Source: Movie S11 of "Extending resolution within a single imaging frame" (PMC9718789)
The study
The authors present Mean-Shift Super Resolution (MSSR), a computational method that processes fluorescence images from ordinary microscopes. They test it on calibration samples and on several kinds of cells, including live ones. "sf-MSSR" means each frame is processed on its own; the superscript 0 is the order of processing.

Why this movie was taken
It is one of two live-cell examples of microtubule growth dynamics. It shows an LLC-PK1 cell (pig kidney epithelial line) stably expressing mEmerald-EB3 (green), a marker of growing microtubule ends. The caption calls the cell apoptotic; no inducing treatment is stated. Left half: diffraction-limited (unprocessed) image. Right half: sf-MSSR order 0. The halves appear to be two sides of one cell, though the text does not say so. Processed brightness depends on local intensity differences, so it is not a direct measure of EB3 amount. 100×/1.47 NA objective, 488 nm laser, 100 ms exposure, 37 °C, 5% CO2. The printed clock runs from 0 to 332 s over 167 frames, about 2 s apart. Scale bar 5 µm.

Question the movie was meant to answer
What can be seen of the EB3 signal and its changes over time in this cell, in the unprocessed and processed halves?

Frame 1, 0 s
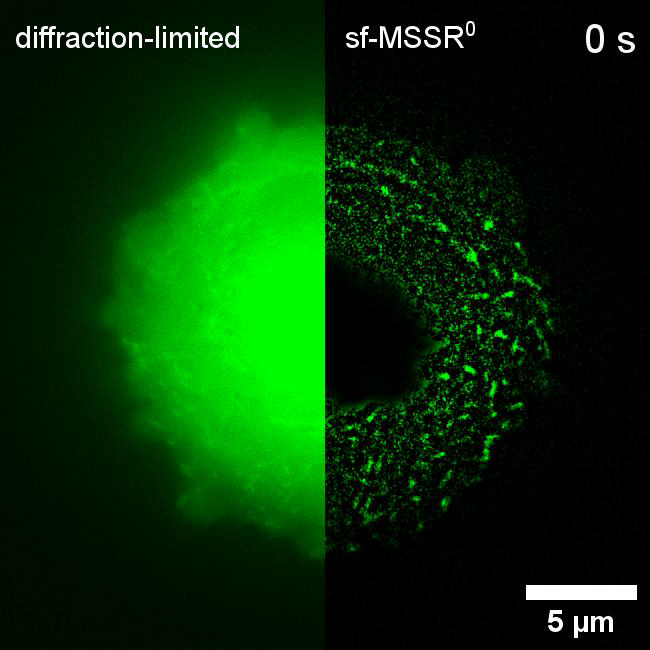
The system is the growing microtubule population of one kidney epithelial cell. EB3 recognises the tubulin lattice at a growing plus end, where GTP has only recently been hydrolysed, and leaves as that lattice matures. A growing end therefore carries a comet, typically about a micrometre long, which disappears when growth stops, while unbound EB3 fills the cytosol. In other apoptotic cells the interphase array is often dismantled, and microtubules may later regrow beneath the cortex. The movie asks whether ends are still growing in this cell, and where.

At the start, the cell is compact, roughly 20 µm across, with a lobed margin. That fits retraction and rounding, but does not prove apoptosis by itself. Its thick centre gives a saturated mEmerald-EB3 haze, probably mostly soluble or out-of-focus protein, that hides most individual ends. The dark core in the processed half matches this featureless haze, so it does not mean EB3 is absent there. Around it, short EB3 dashes fill the thinner periphery, some pointing outward and others running along the margin. They suggest that many microtubules are still polymerising, though only movement will separate comets from static clusters; the finest speckle may be amplified noise.

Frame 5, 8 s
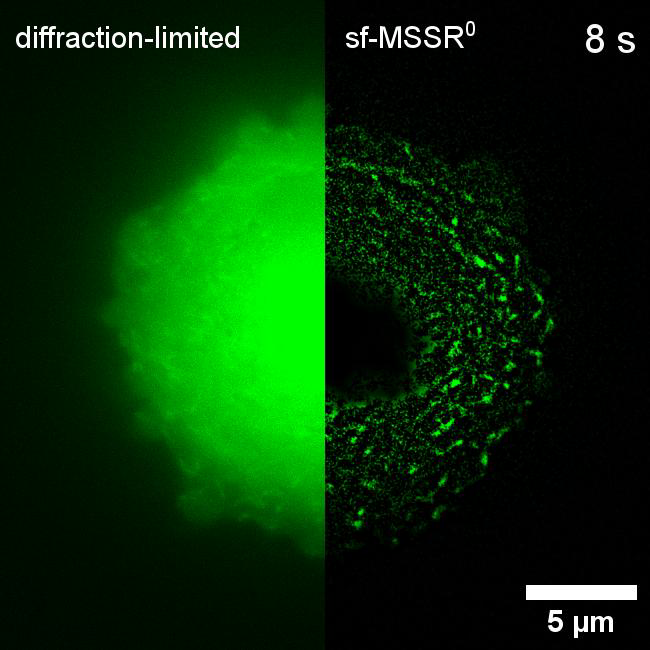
The cell is still polymerising microtubules in its periphery, because EB3 dashes change position or disappear within seconds, too fast for fixed aggregates alone. Near the dense centre, one dash creeps outward for about 4 s and is then lost; its microtubule may have stopped growing or left focus. Not every mark behaves this way. A large EB3 patch beside the upper margin advances only about half a micrometre in 8 s, roughly half the 0.12 µm/s at which EB3 comets move in spread cells of this line in the study's companion movie. A spot at the lower margin barely moves after 2 s, so it could be a slow or stalled end or an EB3 cluster.

Dashes repeatedly line up along an arc parallel to the upper margin, suggesting that ends follow the curved cortex there. The adjoining lobe holds faint speckle but few dashes, as would a bleb containing mostly soluble EB3. The saturated centre shrinks slightly, possibly through bleaching.

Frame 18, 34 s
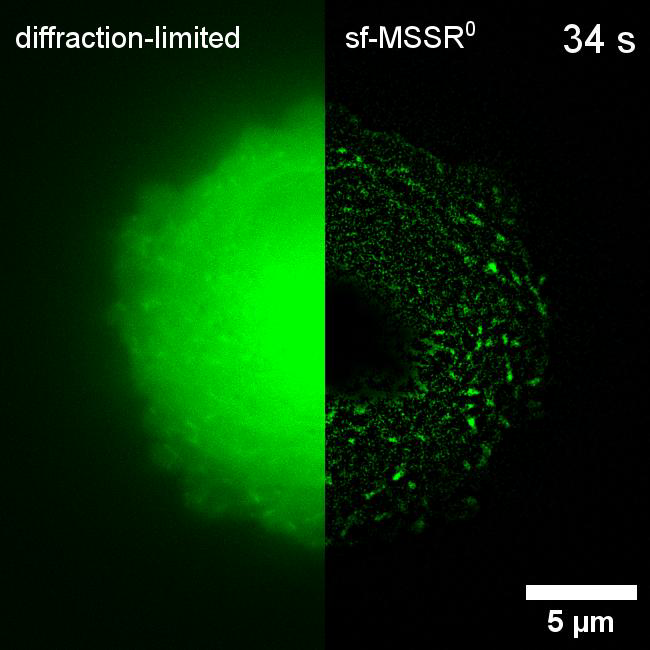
The cell keeps polymerising microtubules through this interval. Most EB3 dashes in the lower periphery are replaced by dashes in new places, yet the region stays populated, as expected if new ends start growing while others pause, shrink or leave focus. The spot at the lower margin now looks like a slow growing end and not a static aggregate: from about 14 to 26 s a dash there advances about 1 µm along the margin, near 0.1 µm/s. Its EB3 trail stretches to about 2 µm at 16 s and is long again at 24–26 s, so EB3 may linger on the new lattice, or a second end may follow the first.

Further round the lower margin, EB3 signal appears at nearly the same cortical site throughout. Successive microtubules may be following one track there, or an end may be lingering; a membrane fold is also possible.

Short dashes now lie at the base of the upper lobe and beyond the arc, so some growing ends have probably entered it. The margin's lobes change shape only modestly, so the cell is not visibly breaking up.

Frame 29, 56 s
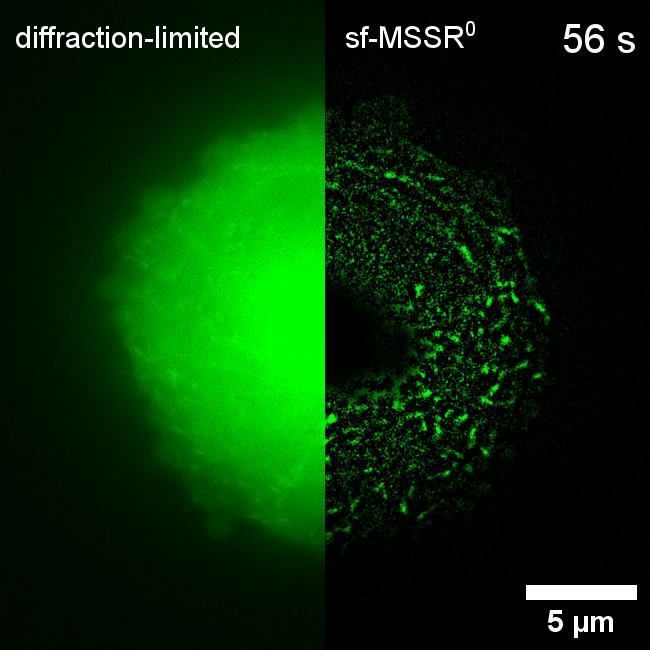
The cell's margin is now more active. A faint, rounded lobe emerges at the upper margin around 42–44 s and persists to 56 s, while the neighbouring lobe flattens. A second small round lobe, about 1.5 µm wide, buds from the lower margin in the unprocessed half at about 52 s. This resembles blebbing, in which pressure pushes membrane away from the actin cortex; in apoptotic cells, caspase-activated ROCK1 commonly drives the contraction (PMC5713361). Blebbing is not unique to death, and a focus change could contribute. The new upper lobe contains speckle but no clear comet, so cytosol has probably entered ahead of growing microtubules, while EB3 dashes still line the arc at its base.

Polymerisation continues. One EB3 streak near the side margin moves outward at roughly 0.1 µm/s from 42 to 48 s, then nearly stops at the edge, as expected of an end meeting the cortex. Another dash creeps away from the dense centre after 48 s, so growth is not confined to the margin.

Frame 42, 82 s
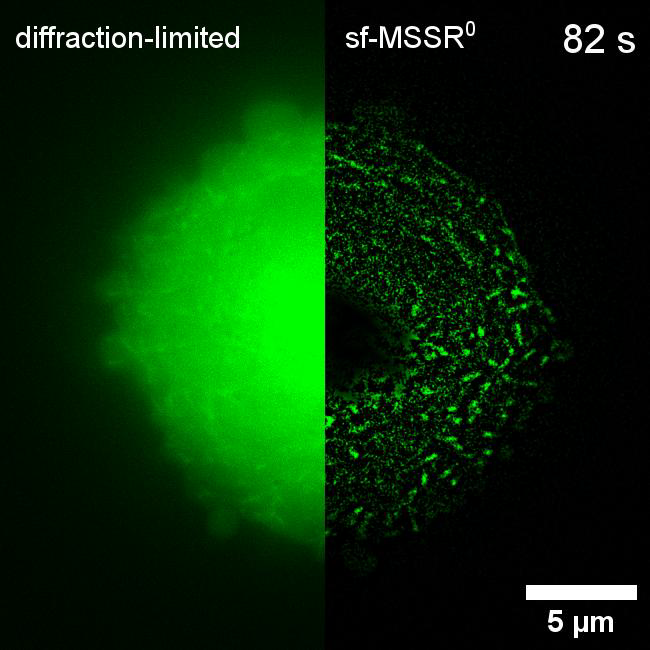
The cell is blebbing at more sites while still polymerising microtubules. A faint round lobe appears below the lower margin by 74 s and remains at 82 s. By then, small lobes also bulge from both sides and near the top, while the earlier upper lobe shrinks slightly. These scattered outpocketings fit contraction-driven blebbing better than a focus change alone. They hold faint EB3 haze or speckle but no clear comets, so cytosol probably enters before microtubules do.

Between lobes, the upper side margin straightens into a thin edge, perhaps cortex under tension. EB3 dashes keep turning over just inside it and in the lower periphery. One streak beside the arc holds its place from 56 to about 64 s and then fades, as if growth paused.

I read the streak at the side edge as one end reaching the cortex, but EB3 signal stays near there to 82 s, longer than a stopped comet should last, so successive ends or a membrane fold are likelier.

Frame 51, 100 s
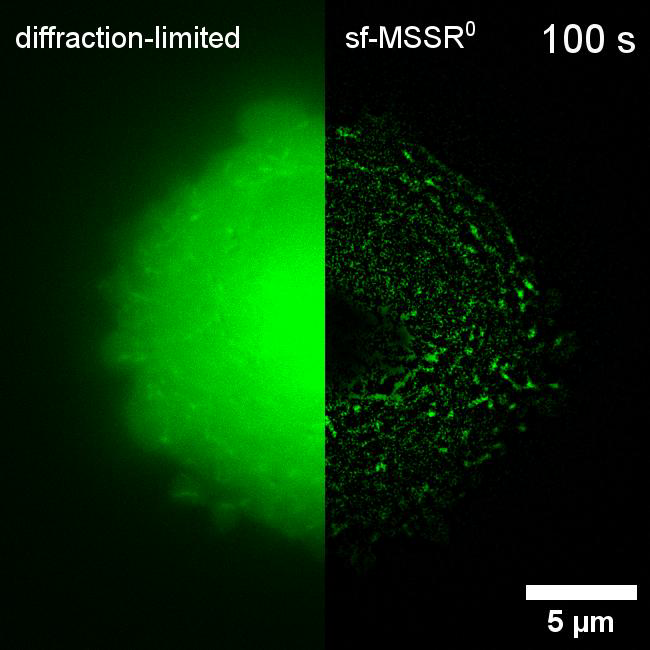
The cell now appears to be growing microtubules into some of its blebs, so these are no longer filled only with cytosol. At the side margin, a lobe that first bulged about 6 s earlier already holds an EB3 dash at 88 s, and another streak reaches into the lobe just forming beside it. That second lobe holds mainly speckle from 92 to 96 s, and by 100 s fresh dashes lie in it. Just inside, another streak lengthens outward from 92 to 100 s at roughly 0.1 µm/s, so successive ends may be using one route into the lobe. In the opposite half, a short streak also lies in a lobe at the lower margin by 100 s. Blebs that start without much cortex probably let growing ends in almost at once where ends are already heading outward.

Also in the unprocessed half, a swelling about 4 µm wide pushes out nearly 1 µm along the lower side margin at 96–98 s, broader than the earlier round blebs; a wider stretch of membrane has probably come off its cortex. The lower periphery shows somewhat fewer dashes at 100 s than at 82 s, but the whole processed image is also dimmer then, so this does not establish a loss of growth. The cell remains intact.

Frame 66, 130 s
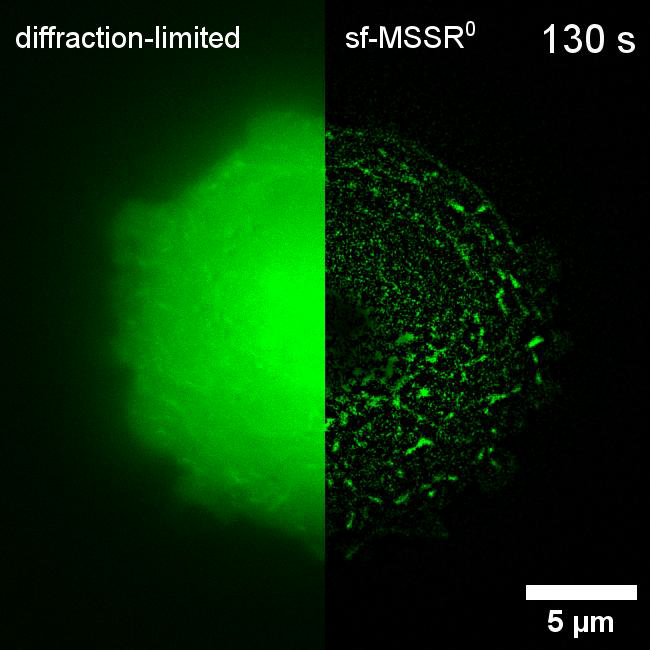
The cell keeps polymerising microtubules while its blebs extend and withdraw over tens of seconds. In the processed half, a lobe over 2 µm wide rises on the upper side margin at about 104 s and stays filled with haze to 130 s. In the unprocessed half, a broad lobe pushes out from the upper side margin by about 124 s, also mostly haze, while the side lobe below it retracts, as when a new actomyosin cortex assembles beneath a bleb and pulls it back.

Growing ends enter other blebs repeatedly. The two side lobes hold EB3 dashes at about 102–108 s and again at 116–122 s, and the lower lobe contains short streaks from about 104 s onward. By 130 s the upper of the two side lobes again shows mainly speckle, with a strong streak at its base, so each end stays there only briefly.

Along the upper arc, dashes line up in two or more roughly concentric rows at 104–124 s, suggesting that the curved cortex guides many ends. One streak on the arc creeps about 0.7 µm between 118 and 126 s and then stalls, as a slowly growing end would. Fresh streaks lie in the lower periphery at 130 s, so growth there continues.

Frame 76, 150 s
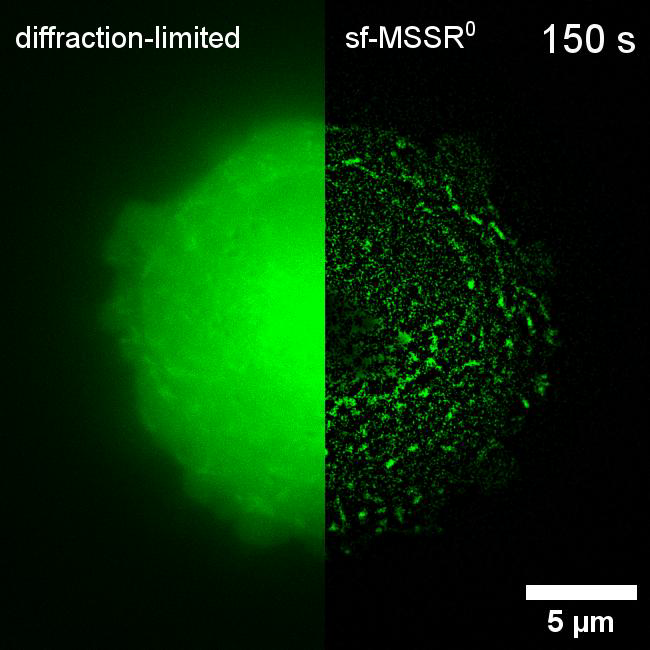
The cell pushes out another bleb while microtubules keep growing beneath it. At the upper shoulder, a small bulge at 136 s expands to about 2 µm by 144 s and still stands at 150 s. This fast rise followed by a hold fits pressure inflating membrane off its cortex. The lobe contains EB3 speckle but no clear comet, and by 150 s a row of streaks runs along its base, parallel to the old margin. Those ends probably still follow the remaining cortex or neighbouring microtubules instead of turning outward.

Ends do turn outward at the side margin. The strong streak at the base of the side lobe extends through the lobe toward its tip by 138 s, and fainter dashes lie in a younger lobe on the lower side margin. By 150 s a curved EB3 track and several short dashes occupy the side edge, so growing ends keep entering it.

Beside the dense centre, one EB3 patch keeps its place from 130 to 150 s while dashes around it turn over. That is unlikely to be a single growing end; it may be a cluster, a microtubule-organising site, or a processing effect at the retreating saturated edge.

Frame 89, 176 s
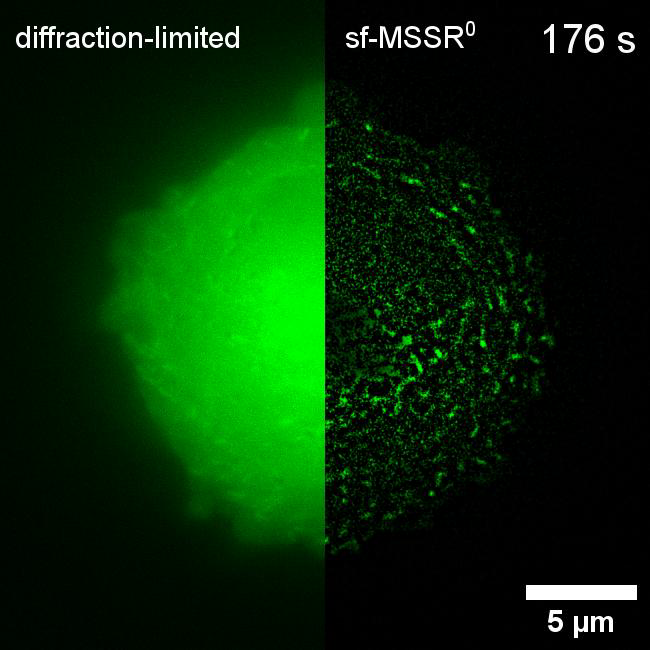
The cell has pushed out another bleb at its top while microtubules keep growing. The bulge is absent at 164 s, visible by 168 s and nearly 2 µm tall at 176 s. Both halves show it where they meet, supporting the idea that they are two sides of one cell. It holds faint EB3 haze with only a bright spot at its base, so cytosol has again probably entered first.

Older blebs are being taken back into the microtubule-containing periphery. The shoulder lobe is lower and now has short dashes in its base, and dashes have replaced much of the haze in the side and lower-side lobes. Recortication and retraction, as in other blebbing cells, would explain this. In the opposite half, the lower side margin draws inward and straightens.

The EB3 patch beside the dense centre still holds its place, and a jagged streak below it persists from 164 to 172 s. These favour clusters, folds or edge amplification over single growing ends.

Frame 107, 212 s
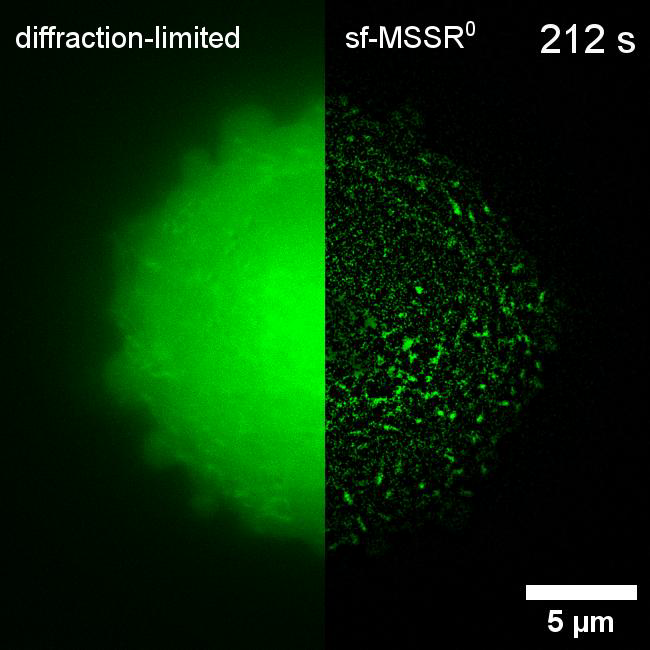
The cell is now blebbing around more of its margin while microtubules keep growing inside it. In the unprocessed half, two rounded lobes rise along the upper margin by about 200 s and stand out at 212 s, and the lower side margin that had drawn straight becomes scalloped again. A lobe beside the top appears by 188 s in the processed half and persists, while the tall top bulge partly withdraws. Growth and retraction at separate sites suggest that local cortex-membrane detachment and recortication are running out of step, probably under continuing contraction. The newest lobes again hold mostly EB3 haze or speckle.

EB3 dashes keep turning over along the upper arc and in the side periphery, so polymerisation has not visibly failed. Beside the dense centre, one clear comet moves away from the fixed EB3 patch until about 190 s at roughly 0.09 µm/s, with its brighter head leading and a thin trail pointing back toward the patch. The patch itself has held for about 80 s, so it is not a single growing end. It could be a site from which microtubules grow, such as a centrosome, though one comet cannot prove it. The saturated core beside it shrinks further, which bleaching or redistribution of soluble EB3 could explain.

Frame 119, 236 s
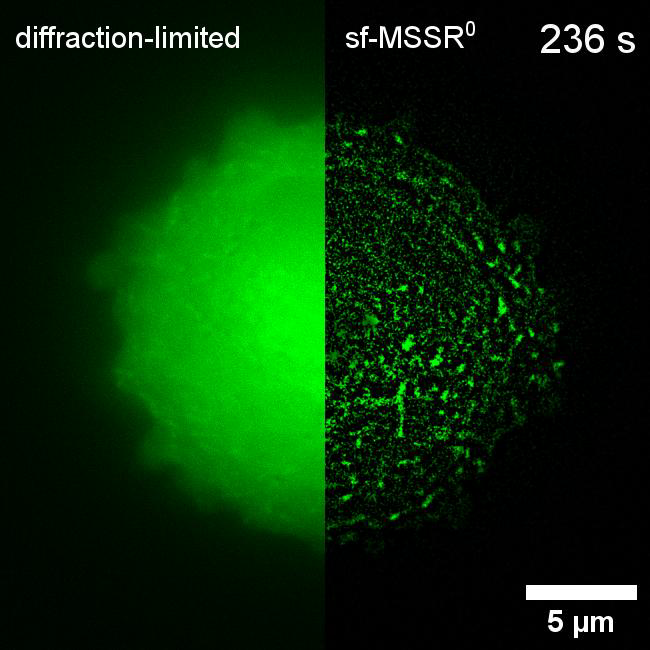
The cell starts three new blebs while retracting older ones and still growing microtubules. By about 228 s a small round lobe buds from the side margin in the unprocessed half and another from the upper side margin in the processed half; both persist to 236 s with mostly EB3 haze. A third, more than 2 µm wide, swells from the lower side margin of the processed half from about 225 s, and by 232 s a bright EB3 dash lies inside it. A growing end has therefore probably entered within about 8 s. The two upper lobes seen at 212 s flatten, and the lobe beside the top sinks as EB3 dashes appear near its base, probably as a new cortex pulls the membrane back.

EB3 dashes keep turning over along the upper side arc, and more now line the lower margin parallel to it, consistent with cortical guidance.

Below the persistent central patch, which has held for over 100 s, an EB3 streak stretches toward the lower margin from 224 s, its far tip advancing about 0.1 µm/s to roughly 2.4 µm. Its rear stays put, unlike one moving comet. Successive ends on a shared track, or EB3 lingering along a lattice or bundle, could explain it; so could a membrane fold.

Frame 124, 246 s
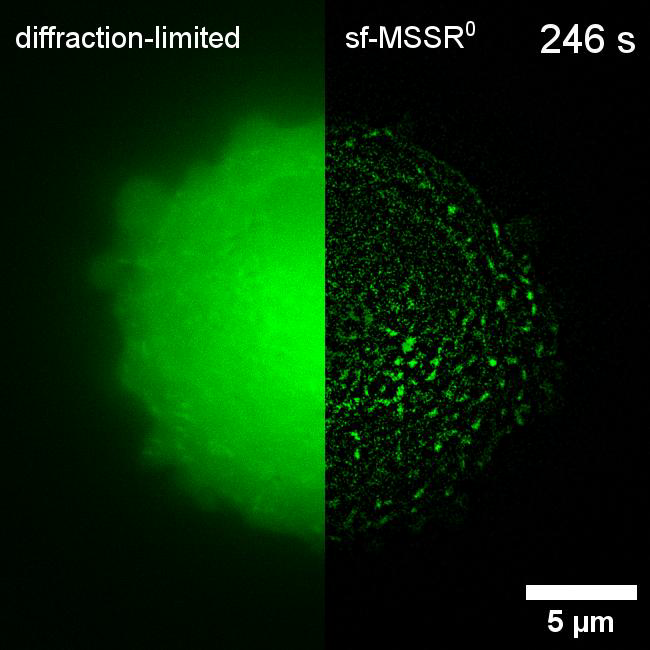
The cell inflates a new bleb while growing microtubules reach into an older one. On the upper side margin of the unprocessed half, a lobe roughly 2.5 µm wide is absent at 236 s, clear by 242 s and larger at 246 s. Such a rapid rise fits cytosol being driven under pressure beneath membrane freed from its cortex. The lobe holds smooth EB3 haze, while an older lower side lobe now contains several short EB3 dashes where haze dominated, so ends have probably entered it. The small side lobe and the upper side lobe across the cell both persist.

The streak below the central patch loses its far portion within about 4 s, leaving only short fragments near its rear. This argues against a stable membrane fold; EB3 probably left as growth stopped, or the microtubule left focus. The patch itself stays put. Dashes along the upper side arc keep changing position, so polymerisation continues.

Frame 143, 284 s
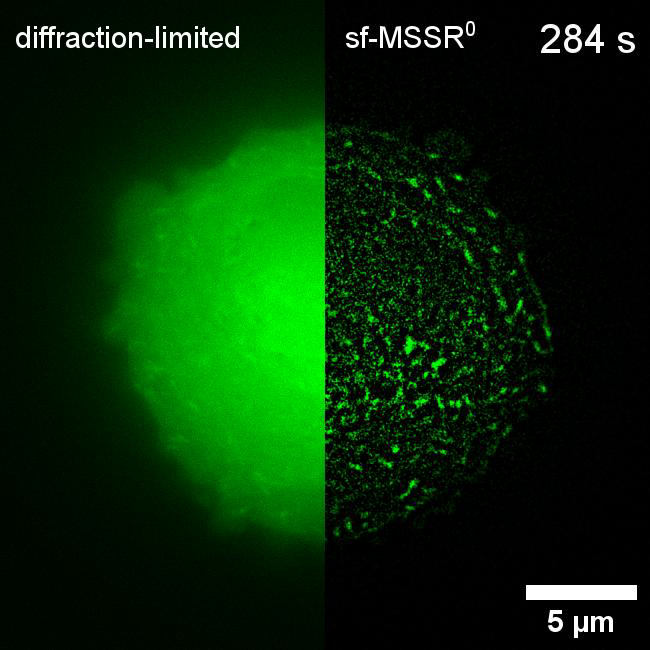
The cell retracts several blebs and raises a new one while microtubules grow along its re-formed edge. In the processed half, the upper side lobe is still visible at 264 s but then withdraws. In the unprocessed half, the large lobe sinks into a broad shoulder with short EB3 dashes near its base, and the small side lobe merges into the margin. As before, recortication and retraction probably explain this. Meanwhile, a haze-filled lobe about 2 µm wide is clear at the upper shoulder by 278 s and persists.

EB3 streaks recur along the side edge from 264 s, and by 284 s a thin line follows the smoothed margin for several micrometres. Ends may be tracking a taut cortex there, though a line this long is not one comet and could partly be amplified membrane edge.

The central patch has now held for over 150 s, and a neighbour stays fixed from 264 s, again favouring clusters or amplification over growing ends. Dashes elsewhere still turn over, so polymerisation continues.

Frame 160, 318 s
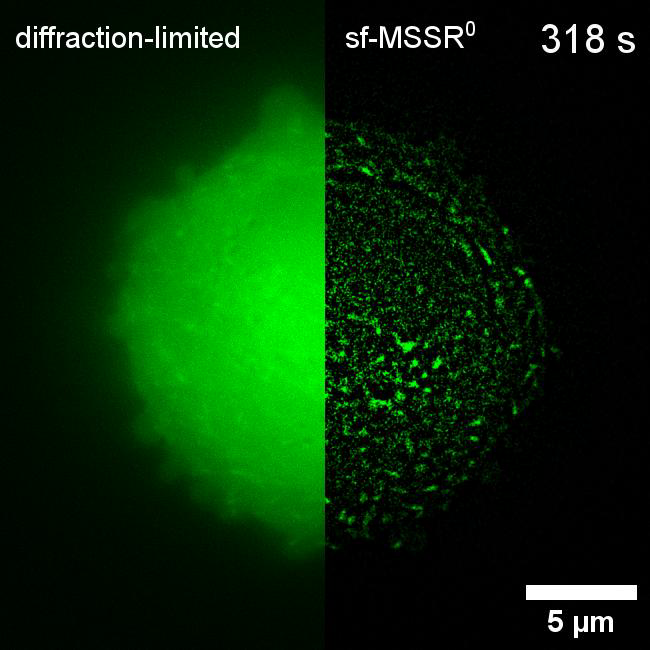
The cell starts new blebs at its poles and lower flanks and takes older ones back, still growing microtubules as the movie nears its end. In the unprocessed half, a lobe about 2 µm wide begins to rise at the top by 312 s and is larger at 318 s, again fitting cytosol pushed beneath detached membrane. From about 306 s the lower margin also bulges across both halves, with EB3 speckle and a few dashes near its base, and by 318 s small lobes scallop the lower side margin of the unprocessed half. The upper-shoulder bleb stands until about 312 s, then sinks into the margin. The broad shoulder across the cell smooths, probably by recortication and retraction.

At the side margin, a narrow EB3-bearing spike sticks out about 0.7 µm beyond the edge at 304–306 s and shortens by 314 s. A growing end may be pushing the membrane out there, though a thin fold would look similar.

The thin line along the side edge breaks into separate EB3 dashes that change position. Some of that line was therefore probably successive growing ends following the cortex, although membrane-edge amplification may add to it. Similar dashes still turn over along the upper arc.

The central patch has now held for nearly 190 s, still unlike a growing end. The cell shows no visible fragmentation.

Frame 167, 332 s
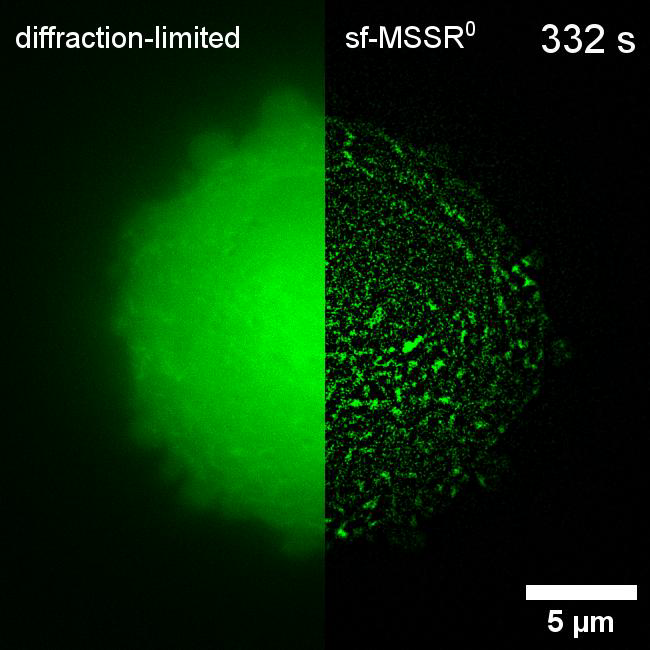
The cell is still blebbing and growing microtubules when the movie ends. In the unprocessed half, a haze-filled lobe about 2 µm wide rises on the upper shoulder, clear by 328 s, while the top bleb persists. Across the cell, a bud about 1 µm wide inflates from about 320 s at the same place where the narrow EB3 spike had stuck out. It holds faint EB3 speckle with a brighter mark inside at 320–322 s, so an end or a remnant of the spike may have been carried into it. Just above it, the margin bulges by 332 s and already contains bright, angular EB3 marks. Ends that had been following the edge may have been carried outward or grown in, though folded membrane could add to that signal.

EB3 dashes keep turning over along the upper arc and lower margin. The central patch has held for about 200 s, so it is almost certainly not one growing end.

Over 332 s, polymerisation therefore coexists with repeated blebbing. The cell has not visibly fragmented, and the movie alone cannot establish that it is apoptotic.

